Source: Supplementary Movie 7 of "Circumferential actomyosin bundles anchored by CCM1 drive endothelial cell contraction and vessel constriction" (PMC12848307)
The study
The authors image intersegmental vessels (ISVs) in the trunk of living, immobilised zebrafish embryos at 2 to 4 days post fertilisation (dpf), and ask how the number, shape and actin cytoskeleton of endothelial cells relate to vessel size.

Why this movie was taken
It is part of the basic description of cortical actin in unmanipulated vessels, at 2 dpf. Endothelial cells express EGFP-UCHD, a reporter of filamentous actin at the cortex and at cell-cell junctions. Both panels appear to show the same field and signal: left, inverted greyscale (darker means more signal); right, a colour intensity scale (apparently purple low, yellow to white high). Red arrows are drawn on the first frame; no legend explains them. Fast confocal time-lapse, 30 frames, 1 min apart, clock 00m00s to 29m00s. Scale bar 5 µm. Unsure: the main text links the movie to an arterial ISV, the supplementary list to a venous ISV.

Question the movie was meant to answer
How is cortical actin arranged in the vessel wall, does the arrangement change over minutes, and does the outline or width of the vessel change locally?

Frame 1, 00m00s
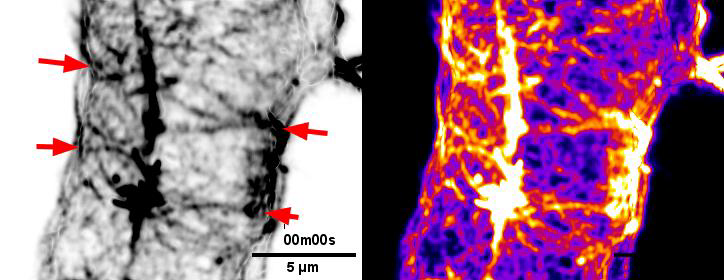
This is a stretch of intersegmental vessel, a tube whose wall is a single layer of flattened endothelial cells sealed by junctions. Under each cell's membrane, a thin cortex of actin filaments, crosslinkers and myosin II resists the outward push of blood pressure and can also pull inward; in zebrafish, weakening this cortex makes endothelial cells larger and small vessels wider (PMC7603353). Because cortical actin typically turns over within a few tens of seconds (PMC6080608), one-minute sampling can show whether the network is remodelled and whether the vessel outline follows, though not the fastest turnover.

At the start, EGFP-UCHD reports two kinds of actin structure. The strongest is a thick, spurred band running along the vessel, most likely a cell-cell junction, which widens into a star-shaped cluster. Elsewhere the cortex is a fine, uneven meshwork with thicker bundles. Two of these run across the vessel from near the junction to an actin-rich patch at the opposite edge, framing an area of sparse mesh. Their crosswise course would suit them to carry hoop tension, but a still image cannot show that they contract. The vessel is about 10.5-11 µm across here, flaring to about 13 µm above, where a strongly labelled process projects from one side, perhaps a protrusion or part of a neighbouring endothelial cell. The edges are gently uneven, and the arrows probably mark where bundles meet them.

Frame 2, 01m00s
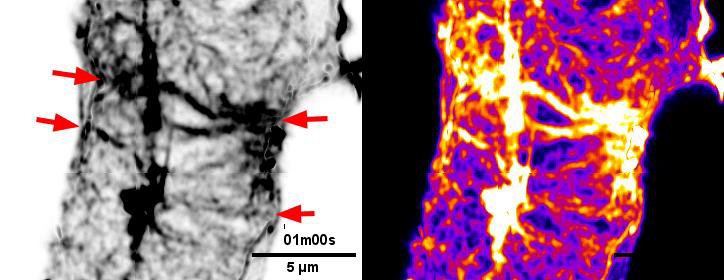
The endothelial cortex reorganises markedly within a minute, concentrating actin in some crosswise bundles and losing it from others, and the vessel narrows as it does so. Between the presumed junction and the opposite edge, the two faint strands at the upper border of the sparse area become dense cables that converge on the edge patch, where EGFP-UCHD signal now extends inward. Actin also builds up on the junction's other side, nearly in line with them. Meanwhile the lower bundle breaks into weak fragments, the lower edge patch thins, and fine mesh partly fills the sparse area.

This probably combines new assembly with myosin gathering existing filaments, while the lower bundle disassembles; the reporter cannot separate these. The star-shaped cluster loses most of its spurs, and the band above it pulls back, leaving a gap crossed by thin strands, so junctional actin is changing too.

Below the side process both edges move inward, and mean width falls from about 10.7 to 10.2 µm. Cable contraction could contribute, but levels of the wall without dense cables narrow as well, so a more general rise in wall tension or a dip in blood pressure is also possible. The arrows have been repositioned, so they seem to follow structures over time.

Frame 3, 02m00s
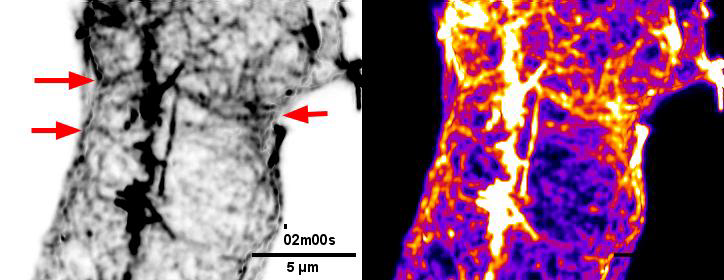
The crosswise cables prove short-lived: within a minute of becoming dense, the lower one is almost gone, the upper one is a faint, frayed strand, and the actin-rich patch where they converged has thinned. The cortex below loses mesh too, widening the sparse area. Filament disassembly probably dominates here, perhaps after a brief myosin-driven contraction.

The vessel edge at that convergence point now sits further inward, by roughly half a micrometre. This would fit cables pulling in the edge locally, although losing the bright patch could also make the edge seem to retreat. The wall lower down instead relaxes outward by about 0.3 µm, recovering most of the width it lost a minute ago, while the upper part beside the cables' former course stays narrow at about 9.9 µm. The shape change is therefore local rather than a uniform squeeze.

Actin meanwhile builds up along the vessel's length. A faint strand beside the presumed junction becomes a distinct thin bundle, the junctional band largely fills its earlier gap, and the star-shaped cluster regrows spurs. The junction thus persists as its actin is continually reshaped.

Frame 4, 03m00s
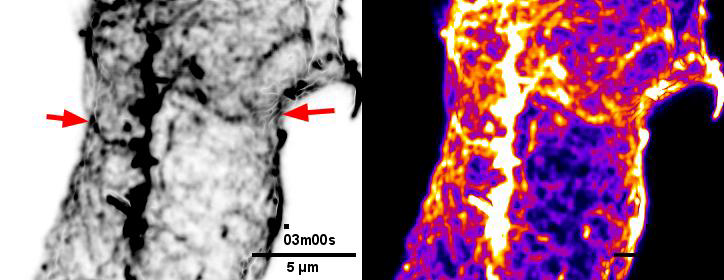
The endothelial cortex shifts actin from the vessel's face toward its junction and edge. The presumed junctional band becomes nearly continuous and straighter, and its star-shaped cluster condenses, losing most spurs but keeping one distinct branch toward the nearer edge. The thin bundle beside it, distinct a minute ago, breaks into faint fragments, so lengthwise bundles are as short-lived as crosswise ones. The sparse area stays open while actin thickens along the adjoining edge, perhaps through local assembly or cortical flow, which these frames cannot separate.

Crosswise actin is not lost entirely. A short, beaded segment remains at the sparse area's upper border, and a thin strand now runs from the junction toward the opposite edge. Actin also strengthens along the side process and its base, with a curved bundle nearby, suggesting that the cortex is reorganising where the process joins the wall.

The earlier indentation does not deepen and may have partly relaxed, but the nearer edge moves inward by about 0.2 µm. The wall therefore narrows slightly further, by 0.1-0.2 µm below the process and about 0.4 µm above it. The cables have faded by now, so they cannot be the only cause.

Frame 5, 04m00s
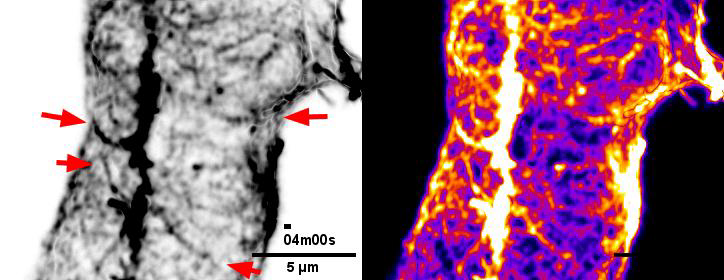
The endothelial cortex now builds actin most strongly along the edge beside the sparse area, where a thin rim becomes a dense band about 1 µm wide with prongs reaching inward. Fine mesh and short crosswise strands partly refill the sparse area at the same time, so actin is not simply draining from the wall's face to its edge. Local assembly probably contributes, although cortical flow or a slight tilt of the wall could also thicken the edge signal.

Crosswise bundles also change position. On the junction's other side, a weak strand becomes a continuous curved bundle from junction to edge, and a thin oblique bundle appears lower on the wall, while the beaded segment at the sparse area's upper border shortens and fades. The presumed junction loses its upper side branches and becomes a smoother, continuous band, perhaps under more even tension.

The outline moves only about 0.1 µm further inward in this minute, so even this large gain of edge actin brings little extra narrowing. The cumulative change is nevertheless clear: just below the side process the vessel is now about 9.6 µm wide, some 0.8 µm less than at the start.

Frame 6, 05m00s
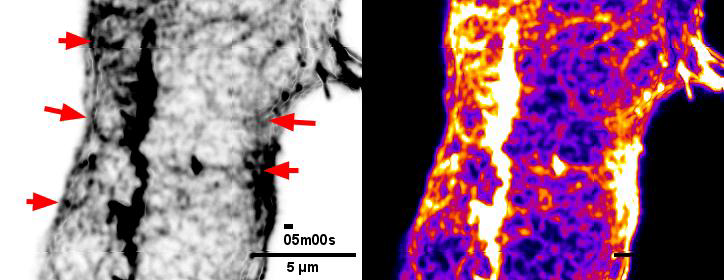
The endothelial cortex redistributes actin on the two sides of the junction in opposite directions. Between the junction and the nearer edge, short spurs and clumps grow from the junctional band over much of its length, and actin thickens in the upper wall there. The smooth band of a minute ago was therefore transient, and any even tension it suggested did not last. Local assembly from the junction is plausible, as is myosin gathering cortical filaments. The curved bundle that joined junction to edge breaks into fragments, having lasted about a minute.

On the broader face, the mesh and several crosswise strands thin. A small actin spot there enlarges into an angular focus, with a thin strand reaching the still-dense edge band. This may be a node where filaments converge.

Both edges of the vessel move slightly the same way, by about 0.1 µm, so this is a sideways shift of the tissue and not a deeper indentation. The wall below the side process pauses at its narrowed width of about 9.7 µm.

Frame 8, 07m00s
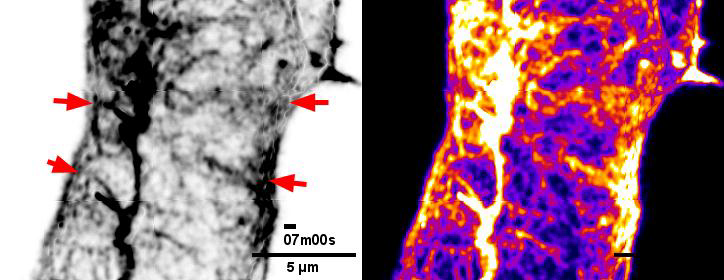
The endothelial cortex rebuilds crosswise actin on the broader face, replacing the angular focus with bundles. The focus rounds up but persists for about a minute, then disappears as an oblique bundle forms nearby and runs into the edge band. Its filaments may have been drawn out into that bundle, or it may have disassembled while new actin formed beside it. A broken belt of denser mesh also develops higher up, from the junction to the edge below the side process, while the lower edge band becomes thinner and patchier.

The presumed junction changes unevenly: its middle segment thins to a narrow line, while actin gathers in a branched cluster above. Below, the star-shaped cluster's one remaining spur, a stub two minutes ago, lengthens into a distinct side branch within the first minute and stays through the second. It has lasted at least four minutes, longer than the crosswise bundles so far.

The new crosswise actin brings no further narrowing below the side process, where width is steady at about 9.7 µm. Above the process the vessel goes on narrowing, from about 12.4 to 12.1 µm, as the process itself draws in, so its retraction may pull the flared wall with it.

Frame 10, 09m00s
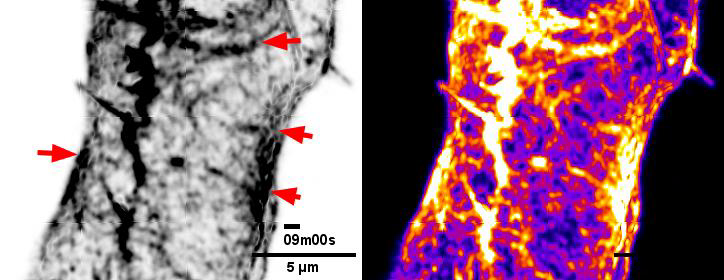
The endothelial cortex moves its strongest crosswise actin to a new level, beside the base of the side process. The broken belt below disperses within the first minute as a dense cable forms above it on the broader face; the cable is still there a minute later but more beaded, so it outlasts several earlier ones. Lower down, an oblique bundle comes and goes within the interval, and a compact actin focus appears in the last minute, again as a possible node.

The presumed junction grows comb-like spurs toward the nearer edge. One then lengthens into a straight spike projecting just past the vessel outline, resembling a filopodium, while the side process thins. Below, a gap opens above the star-shaped cluster, whose side branch shortens and then becomes slender.

Actin also builds up along the nearer edge, roughly opposite the persistent edge band, yet width there holds at about 10.2 µm. At the cable's own level the vessel narrows a little more, from about 12.1 to 11.9 µm, with both edges moving inward. The cable could add to this, but narrowing here began minutes before it formed and accompanies the thinning of the process.

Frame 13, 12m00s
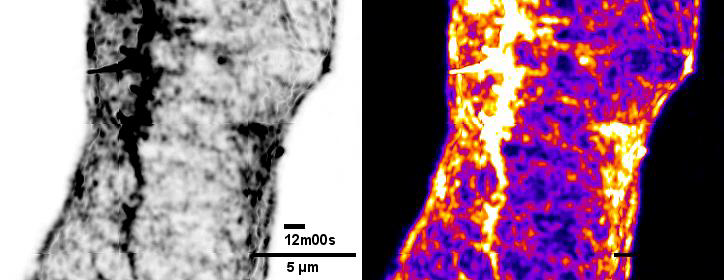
The endothelial cortex loses crosswise actin from its broad face while the junction and edge stay enriched. The cable near the side process persists at ten minutes, frays by eleven and is gone by twelve, leaving a small focus near its former course; the lower focus disappeared within the first minute. Disassembly probably dominates, since the strong signal elsewhere argues against simple dimming. Along the persistent edge band, actin thins and then gathers in the last minute into a wedge with a short, dense bar pointing inward, perhaps a new bundle starting there.

The presumed junction's spike retracts to a blunt spur within a minute, while another grows from a higher spur toward the nearer edge, a turnover typical of filopodia-like actin. The junction then thickens into a serrated band, while the star-shaped cluster below slims and loses its slender side branch. The side process also fades to a blunt corner, probably retracting.

At the lost cable's level the vessel stays about 12 µm wide, so the narrowing that developed there is not undone when the cable goes. Lower down, the nearer edge creeps inward and the wall narrows by 0.2-0.3 µm, without a matching crosswise cable.

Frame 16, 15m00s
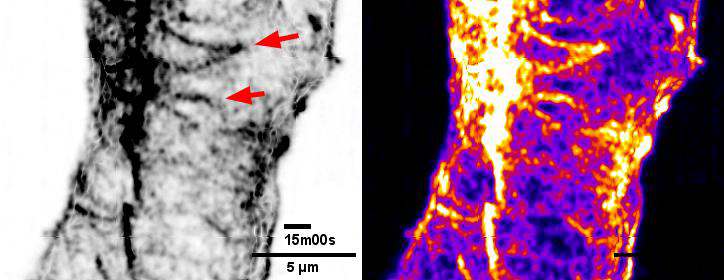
The endothelial cortex regrows crosswise actin on its broad face, now mostly from the junction. A strand appears by thirteen minutes high on the wall, and by fifteen it has become two curved bundles converging toward a tip short of the opposite edge. A lower bundle reaches out from the junction at fourteen minutes, then thins and largely detaches. On the junction's other side, faint strands condense by fifteen minutes into a bundle running from the nearer edge toward the lower junction. Junction-linked assembly is plausible, as is myosin gathering mesh into cables. The arrows on the broad face now mark bundle ends short of the edge.

The presumed junction thickens above as actin fills the wall toward the nearer edge, and its spike shortens back inside the outline. Below, the star-shaped cluster becomes a smooth rod. The actin wedge at the opposite edge disperses after thirteen minutes, while a small point re-forms at the side process.

The vessel reaches its lowest mean width below the process at thirteen minutes, about 9.8 µm, and starts to widen as the wedge disperses. The edge between this process and the wedge bulges outward by 0.3-0.4 µm. Local loss of tension could explain this, although a slight sideways shift of the tissue adds to the movement.

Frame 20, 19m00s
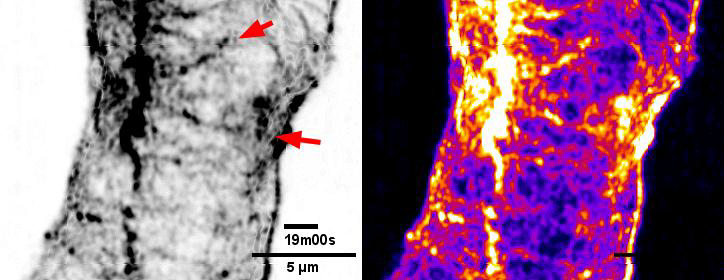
The endothelial cortex assembles one long crosswise cable over most of the broad face, apparently by linking separate pieces. A short oblique segment near the junction strengthens by sixteen minutes, fragments line up between it and the opposite edge at seventeen, and by eighteen they form a nearly continuous cable that meets the edge but stops about 1.5 µm short of the junction. A minute later only the junction-side segment stays dense. Myosin aligning existing filaments, or assembly between the pieces, could produce this. Actin at the edge below the side process thickens before the cable completes and outlasts its break, so this region may act as an anchor.

The converging bundles higher up last longer: both persist through seventeen minutes, then fray, leaving mainly the lower arm. Between the nearer edge and the lower junction, a bundle holds its place throughout and only becomes beaded at nineteen, so some crosswise actin is far more stable.

The presumed junction's smooth lower rod becomes beaded, with a wider gap above it, while the upper band stays strong. The side process blunts further. The vessel widens as the cable assembles, from about 10.0 to 10.3 µm below the process, mostly before eighteen minutes. The long cable thus brings no visible constriction; its bundling might even be a response to stretch.

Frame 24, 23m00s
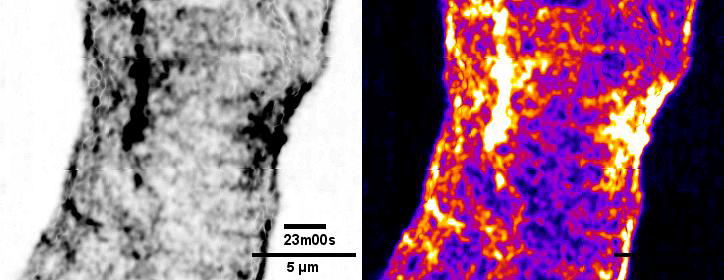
The endothelial cortex gives up its long crosswise cable and gathers actin at the edge below the side process. The cable's remaining segment fades within a minute or two, and the last converging arm higher up is gone by twenty-one minutes. The edge cortex and a separate inner patch, still distinct at nineteen minutes, merge by twenty-two into a dense cluster, which then sends short prongs onto the broad face. Growth after the cable is lost shows that this site does not need an intact cable. Myosin-driven gathering or local assembly could build it. The bundle between the nearer edge and the lower junction, by contrast, persists in much the same place.

The presumed junction loses actin along its lower rod, which fragments until only isolated spots and faint traces remain, while a thick middle segment persists. The cells need not have separated: junctional actin could disassemble while adhesion holds, or that stretch could leave the focal plane.

The lower vessel shifts slightly sideways and the side process stays blunt. Width below the process stays about 10.3 µm, so the dense edge cluster brings no clear local narrowing.

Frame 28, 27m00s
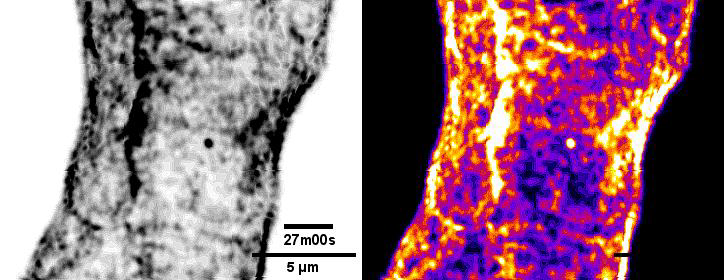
The endothelial cortex rebuilds junctional actin while dispersing the dense cluster at the edge below the side process. Along the presumed junction, the lower gap holds at twenty-four minutes, faint traces bridge it over the next two, and by twenty-seven a continuous tail extends from the thick segment. Its return along the same line favours a contact that persisted while its actin turned over, although the frame at twenty-seven minutes is noisier and brighter than its neighbours and may exaggerate the tail. Higher up, the band thins and then breaks, leaving a narrow gap.

The edge cluster loses its prongs and spreads into a looser band along the edge with a patchy inner fringe, as expected if filaments disassemble or relax outward from a gathered state. Short clumps beside the upper junction come and go, and by twenty-seven minutes a curved bundle reaches onto the broad face. A round spot there appears only in that frame, so it could be a brief actin focus or an artefact. The long-lived bundle at the nearer edge thins into a beaded arc.

The vessel keeps its width of about 10.3 µm as the cluster disperses, again showing no clear link between local actin density and diameter.

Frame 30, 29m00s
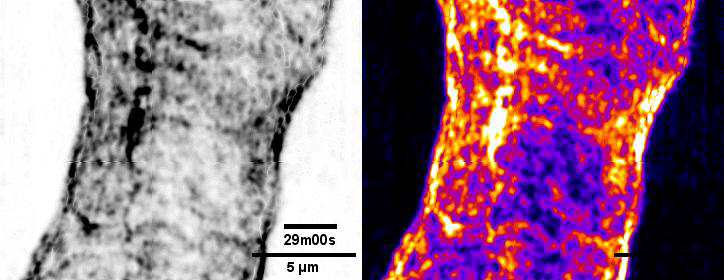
The endothelial cortex again takes apart what it has just rebuilt. The presumed junction loses most of its restored tail by twenty-eight minutes, leaving a faint trace and then a short stub, while its upper band breaks into separate clumps by twenty-nine. The thick middle segment stays, so junctional actin turns over unevenly along a line that itself persists.

The edge cluster's inner fringe keeps thinning, consistent with net disassembly, and the rim becomes beaded. A faint strand arches along the sparse area's upper border at twenty-eight minutes and is fragmentary a minute later. The curved bundle higher up persists but shortens, and a small bundle thickens at the lower part of the nearer edge. The isolated round spot is gone and was probably an artefact.

The width holds at about 10.4 µm below the side process. Over the half hour, cortical actin reorganises within minutes while the vessel narrows by several tenths of a micrometre, up to about 0.8 µm locally, and then recovers more than half of it; above the process it ends about 1 µm narrower than it began. Myosin and tension were not measured, so what drives these changes is not shown.

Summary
Endothelial cells form the vessel wall and support it with cortical actin, which resists blood pressure and, in other cells, generates tension with myosin. In this intersegmental vessel, EGFP-UCHD reports a fine cortical mesh, crosswise bundles, enriched edges and a thick lengthwise band, probably a junction. Most crosswise bundles form, break and reappear within one to several minutes. Two became dense cables at 01m00s and were nearly gone by 02m00s, another lasted from about 08m00s to 11m00s, and one crossed most of the broad face at 18m00s only briefly. A bundle between the nearer edge and the lower junction was more stable, persisting from about 15m00s to 24m00s. Actin also gathered at the edges, first beside the sparse area (04m00s) and later below the side process (19m00s to 23m00s), before dispersing. The presumed junction lost its star-shaped cluster by 15m00s, and its lower part fragmented, partly returned at 27m00s and faded again. The side process retracted to a blunt corner. Assembly, disassembly and myosin-driven gathering could all contribute, and the reporter cannot separate them.

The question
The movie answers most of this. It clearly shows how actin is arranged: mesh with crosswise bundles between the junction and the edges (00m00s, 09m00s). It also clearly shows rearrangement within a minute (00m00s to 02m00s) and over the half hour (00m00s, 19m00s, 29m00s). Width changes too. Just below the side process it fell from about 10.4 to 9.6 µm by 04m00s. Averaged along the wall below the process it fell from about 10.7 to 9.8 µm by 13m00s, then recovered to about 10.3 µm by 18m00s and held. Both edges moved inward at first, so this is not tissue shift. Above the process the vessel narrowed from about 13 to 12 µm by 09m00s and stayed narrow. The link to actin is loose. The first narrowing coincided with the dense cables at 01m00s, but levels without cables narrowed too, and the long cable at 18m00s formed as the wall widened. One vessel, without myosin, tension or pressure measurements, cannot show whether actin controls diameter.

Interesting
First, actin repeatedly concentrates at the edge below the side process (01m00s, 18m00s to 23m00s), including after the long cable breaks. This site may be an anchor or a response to local curvature. The recurrence is clear, the function a guess. Imaging myosin and vinculin there, then cutting incoming cables with a laser, would test whether it bears tension.

Second, the vessel narrows by up to about 0.8 µm and partly recovers within 20 minutes, while above the side process the narrowing lasts as that process retracts. The change is clear; whether wall contraction, blood pressure or retraction drives it is not. Imaging the lumen, myosin and blood flow together, with and without brief myosin inhibition, would separate these.

Third, junctional actin comes and goes along a persistent line (lost around 23m00s, partly back by 27m00s), and its spurs lengthen into spikes, one passing the outline at 09m00s. In other zebrafish endothelial junctions, lamellipodia rich in actin and VE-cadherin cycle with a median duration of 6 min (PMC6119192), so some spurs may be these and not filopodia. Dual imaging with VE-cadherin and ZO-1 in full z-stacks, plus mosaic membrane labelling, would tell them apart.

